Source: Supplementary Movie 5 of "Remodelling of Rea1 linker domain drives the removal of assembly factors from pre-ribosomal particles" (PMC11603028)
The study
Rea1 is a very large AAA+ ATPase with a ring of six AAA+ domains and a long linker (stem, middle and top domains). The authors study the linker by electron microscopy, biochemistry and yeast assays.

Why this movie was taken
It is one of three example movies from an in-vitro microtubule gliding assay with purified proteins; no cells are filmed. A modified S. cerevisiae Rea1 (lacking the AAA2 helix 2 insert, most of the D/E-rich region and the MIDAS domain) carries GFP in its AAA5 domain, which anchors it to anti-GFP antibody on the cover slide. A dynein microtubule-binding domain is attached to the linker top2 domain. Microtubules of porcine tubulin, partly TMR-labelled and taxol-stabilised, are imaged by TIRF; they are the bright rods on black. The condition is most likely with ATP (not stated in the file description). Single panel, no printed clock or scale bar. The methods give a typical interval of 15 s per frame; not confirmed for this file.

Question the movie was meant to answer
How do microtubules behave over time on a surface coated with this Rea1 construct?

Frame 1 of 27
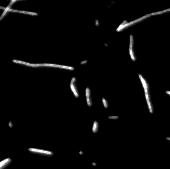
Rea1 normally works on maturing 60S ribosome precursors, where other work shows it uses ATP to strip off assembly factors such as Ytm1 and Rsa4. Its ring of six AAA+ domains hydrolyses ATP, and the long linker is thought to swing relative to the ring, but whether that swing delivers mechanical force is hard to see directly. This assay turns the question into one about transport. GFP in AAA5 fixes the ring to the antibody-coated glass, while the dynein microtubule-binding domain on linker top2 serves only as a handle, without dynein's own motor. If the linkers swing with a consistent bias while gripping and releasing the lattice, many of them together could push a microtubule along its axis. Loose tethering alone would instead give back-and-forth jitter or detachment.

At the start, microtubules of very different lengths lie at the surface, probably held by Rea1, since TIRF excites only tubulin close to the glass. Several are curved, including a short one with a hooked end, which suggests that stiff, taxol-stabilised polymers are held at several points. A few cross or overlap, and the brighter stretches may be overlaps or uneven TMR labelling. One frame cannot reveal movement or polarity, so these positions are the baseline.

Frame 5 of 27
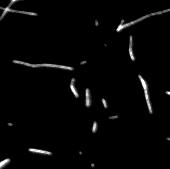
Rea1 is holding the microtubules on the glass, but it has not yet carried any of them clearly along its own axis. Over four intervals (about a minute if frames are 15 s apart), the long microtubules and the crossed pair keep their places and bends, apart from a slight common shift best read as stage drift.

What movement there is looks like pivoting. The short rod beside the hooked microtubule swings its lower end by a few degrees, mostly in the last interval. In that last frame its lower half also becomes nearly twice as bright and thicker while its upper half is unchanged, so another piece of tubulin has probably settled over it, and the lower end cannot be placed exactly. The small barb at the tip of the long curved microtubule turns away from it, and the tiniest fragment reorients early on and then stays put. Another fragment touches the surface for a single frame and is gone, so a few dynein-handle contacts do not always hold. Short polymers probably have few Rea1 contacts, so thermal motion can turn them about a flexible tether, whereas long ones are pinned at many points.

This does not rule out force from the linker: gliding could be slower than one minute reveals, or individual swings could be poorly coordinated or opposed by inactive Rea1 molecules acting as anchors.

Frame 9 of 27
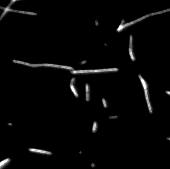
Rea1 now appears to be moving one microtubule. The short rod beside the hooked one shifts lengthwise by roughly a quarter of its length, toward the long kinked microtubule, while keeping its length and orientation. It advances in the same direction at each interval, faster at the beginning and end, while its neighbours stay put, so stage drift cannot explain it. Biased linker swings, with the dynein handle gripping and releasing the lattice, would produce such axial movement. Four small steps on one short polymer could still be chance diffusion along weak tethers, and without polarity marks the direction relative to its plus end is unknown.

The long microtubule that now touches the kinked one's end did not glide there. It landed from solution: first a blurred patch appeared near its far end, then the whole rod, probably one end captured before the rest settled. A small fragment also visited the surface briefly and left, so binding can be reversible. Long, bent microtubules remain held, perhaps by non-cycling Rea1.

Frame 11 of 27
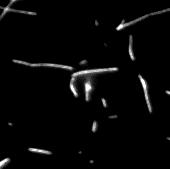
Rea1 is still catching microtubules more readily than it carries them. The short rod that had been advancing stalls: after at most a slight further step, its lower end is back where it was at frame 9. Sustained gliding would have continued, so that advance now looks intermittent at best, with cycling linkers perhaps opposed by stuck ones, or simply diffusive. A bright, hazy spot over its upper part is probably another microtubule arriving, one end captured and the rest still out of the evanescent field.

The recently landed microtubule bends within one interval: its near end swings sideways from the kinked microtubule to the hooked one's tip, while its far end stays fixed. That end was probably untethered, then caught by surface Rea1 in its new place, which would hold the bend. Linker force is not required.

The "barb" closes toward the long curved microtubule, then reopens, so it is more likely a short microtubule rocking across its tip. One tiny fragment creeps steadily in one direction, but may be only loosely tethered.

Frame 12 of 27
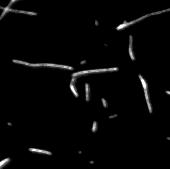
Rea1 failed to keep the newcomer: the bright, hazy spot over the short rod has gone within one interval, and the rod beneath is left intact. My frame 11 reading of a microtubule arriving therefore needs amending, as it was at most a brief encounter, probably a microtubule or tubulin aggregate that touched the surface without enough dynein-handle contacts to hold it. With the rod unobscured, its lower end has not moved, so the stall is real and there is still no sustained gliding.

The recently landed microtubule keeps its new bend, with its near end still at the hooked one's tip. This supports capture of that end by surface Rea1, since a free, stiff polymer should spring straight. The "barb" rocks partly closed again, and a tiny fragment below the short rods tilts slightly, as expected for thermal pivoting on few tethers. The other long microtubules stay put, so if their Rea1 linkers are cycling, they produce no visible net transport over this interval.

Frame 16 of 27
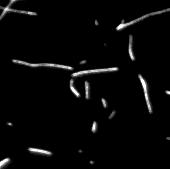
Rea1 lets the short rod advance again, so the stall in my frame 11 and 12 notes was a pause rather than an end. After staying put for one interval, the rod moves about an eighth of its length in its earlier direction, toward the recently landed microtubule, mostly over two intervals, then stops again. Roughly a third of that only regains the ground it lost just after frame 10, so its travel is biased but not strictly one-way. Biased linker swings working against temporary anchors would fit, and so would diffusion on weak tethers.

The hooked microtubule now seems to slip along its own curve. In the last two intervals its lower end advances while its upper end pulls away from the landed microtubule, opening a gap, and its bend stays in place, probably pinned by Rea1. Its lower arm also swings outward, toward the short rod, so part of this may be pivoting. It moves opposite to the rod, which excludes stage drift; opposite lattice polarity could explain this but is not marked.

A tiny fragment turns sharply in one interval and then holds, as if recaptured, and the "barb" reopens. The long microtubules remain anchored.

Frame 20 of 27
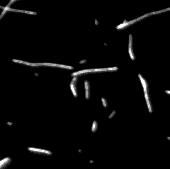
Rea1 holds the hooked microtubule near its bend and lets it pivot rather than carrying it along. Over these four intervals its lower arm swings back inward while its upper arm tips the opposite way, closing the gap to the landed microtubule's end. The bend stays in place and its angle is roughly preserved, so the polymer turns almost as a rigid body, by about 20 degrees.

This weakens my frame 16 suggestion of slipping along its curve: pivoting about one anchored region explains most of that change and its reversal. It also suggests the hook belongs to the lattice, perhaps at a defect or a join, rather than being imposed by several Rea1 contacts. The turn is gradual, so thermal motion on a flexible tether or uneven linker pulls could both produce it.

The short rod pauses again, and the long microtubules remain anchored. The "barb" swings partly closed. A faint tubulin fragment appears below the kinked microtubule in the last frame, probably newly captured, though it may not stay.

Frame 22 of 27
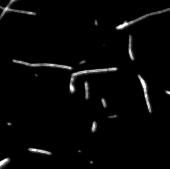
Rea1 appears to be losing its hold on the hooked microtubule's lower arm. The hook first reverses the turn it made up to frame 20: its lower arm swings about 15 degrees back toward the short rod, while its upper arm stays against the landed microtubule's end. Then, within one interval, the lower arm is replaced by a short, thick, bright stub. One explanation is that the arm has tilted off the glass, so it is seen foreshortened and its far part lies beyond the evanescent field. If the hook is built into the lattice, rolling about the upper arm would do this. A break at a defect or the arm folding back on itself is also possible; the arm's return would rule out a break. Either way, one-directional gliding is not needed to explain the change, and a swing that reverses speaks for thermal pivoting.

The faint fragment beyond the short rods swings by roughly 40 degrees in the last interval, back to the orientation it had at the start. It pivots about one end, which stays in place while the other sweeps round, as expected if few tethers hold it near that end. Another tiny fragment fades almost entirely, probably by detaching. The newly captured one under the kinked microtubule has stayed. The short rod is still paused, and the long microtubules remain anchored.

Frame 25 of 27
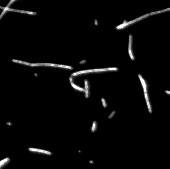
Rea1's grip on the hooked microtubule was lost only briefly. The short, bright stub lengthens over two intervals back into a full lower arm, which swings on until its end meets the short rod, then holds. This makes the break I considered at frame 22 unlikely and favours an arm that tilted off the glass, or folded, and then settled where surface Rea1 could catch it. The upper arm still meets the landed microtubule's end and roughly keeps its direction, while the lower arm lies some 30 degrees closer to the rod than at frame 21. The bend has therefore tightened markedly, and the hook is not simply turning as a rigid body. A flexible defect at the bend would allow this, with the new Rea1 contacts, or contact with the rod, holding the strained shape. Thermal motion could have brought the arm there; a pull by the linkers is possible but not shown.

The short rod takes one small step, under a tenth of its length, in its earlier direction. The step comes before the arm reaches the rod, so contact did not push it. That adds modest support for biased linker swings.

The faint fragment turns about 40 degrees in one interval, again about the same end, then holds. The long microtubules remain anchored.

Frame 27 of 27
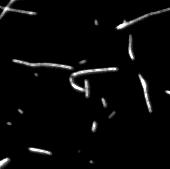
Rea1 is still picking up tubulin from solution, but it moves nothing already on the glass over these last two intervals. A new short fragment appears well beyond the kinked microtubule, near the tiny fragment that reoriented early in the movie. It is broader and slightly hazy at first, then a slimmer rod in the same place, as expected if one part is caught by a few dynein handles before the rest settles. The fragment that had nearly faded by frame 22 has not returned, so it probably detached. Another tiny spot dims while the other fragments keep their brightness, which suggests it is loosening or losing tubulin rather than sharing in general bleaching.

The hooked microtubule's lower arm stays against the short rod, and the rod itself does not advance, so its small steps remain intermittent. The long microtubules end much as they were.

Across the movie, this construct clearly binds microtubules and lets short ones pivot. Only one short rod gives a hint of directed movement, with a net shift one way through pauses and one slight backslip, which is compatible with biased linker swings. Without polarity marks or a no-ATP comparison, diffusion cannot be excluded.

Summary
Rea1's linker is thought to swing relative to its ATPase ring. Here the ring is fixed to the glass through GFP, and a dynein microtubule-binding domain on the linker tip grips microtubules. Biased swings could therefore push a filament along its axis.

At 15 s per frame (unconfirmed), the movie covers about 6.5 min. Long microtubules stayed anchored throughout. One short rod advanced by a quarter of its length between 1 and 2 min, stepped on and slipped back slightly at about 2.5 min, took a smaller step between 3 and 3.5 min and another at about 5.5 min. Its net travel was somewhat under half its length. A long microtubule had landed from solution by 2 min, and one interval later its near end bent and was held. The hooked microtubule pivoted to and fro from about 3.5 min, keeping its bend at first. It apparently tilted one arm off the glass at 5.25 min and regained it by 5.75 min with a visibly tighter bend. Short fragments came and went.

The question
On this surface most microtubules remain bound and nearly stationary. Short ones pivot about their attachments, and some tubulin binds or leaves. One short rod moves along its axis, in steps with a net shift one way (frames 5–9, 12–16 and 22–23; compare frames 1 and 27), while its neighbours stay put. Only one backslip is clear, about a twentieth of its length after frame 10. The movie therefore answers how the microtubules behave clearly, but answers only partly whether Rea1 drives them. The file description calls it a gliding event, and the rod is the only clear candidate. In another of the study's examples (Supplementary Movie 4), a short rod likewise shifts one way with pauses, by nearly its own length over 15 intervals. In the dynein control (Supplementary Movie 7), most microtubules leave their starting places and one long one travels about five lengths, so the movement on Rea1 is much more restricted. The rod fits biased linker swings opposed by non-cycling anchors. One filament moving in a few small steps could also be diffusing on weak tethers. The presence of ATP is unconfirmed, and there is no polarity mark or no-ATP comparison here.

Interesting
First, a faint fragment beyond the short rods switches between two orientations about 40 degrees apart (frames 1, 16, 22 and 27), each time within one interval. One end stays nearly fixed. It may be tethered at that end while its free end is caught by either of two Rea1 sites. Confidence is moderate; faster imaging at lower Rea1 density would test it.

Second, the hooked microtubule's upper end stays against the landed microtubule's end from frame 18 on, despite the hook's turning, although the junction remains dimmer than either filament. They might be annealing, as taxol-stabilised microtubules can [PMC4999061], or merely touching. Confidence is low; two differently labelled microtubule populations, or electron microscopy of the joint, would show which.

Third, the hook tightens by the end: its arms depart from a straight line by about 45 degrees until frame 21 but by 70 degrees or more from frame 24. A flexible lattice defect, or linker pulls on its lower arm, could explain this, as could recapture in a strained shape. Confidence is high for the tightening but low for its cause. Comparing hooks with ATP, without ATP and with an ATPase-dead Rea1 would separate active pulling from passive capture.

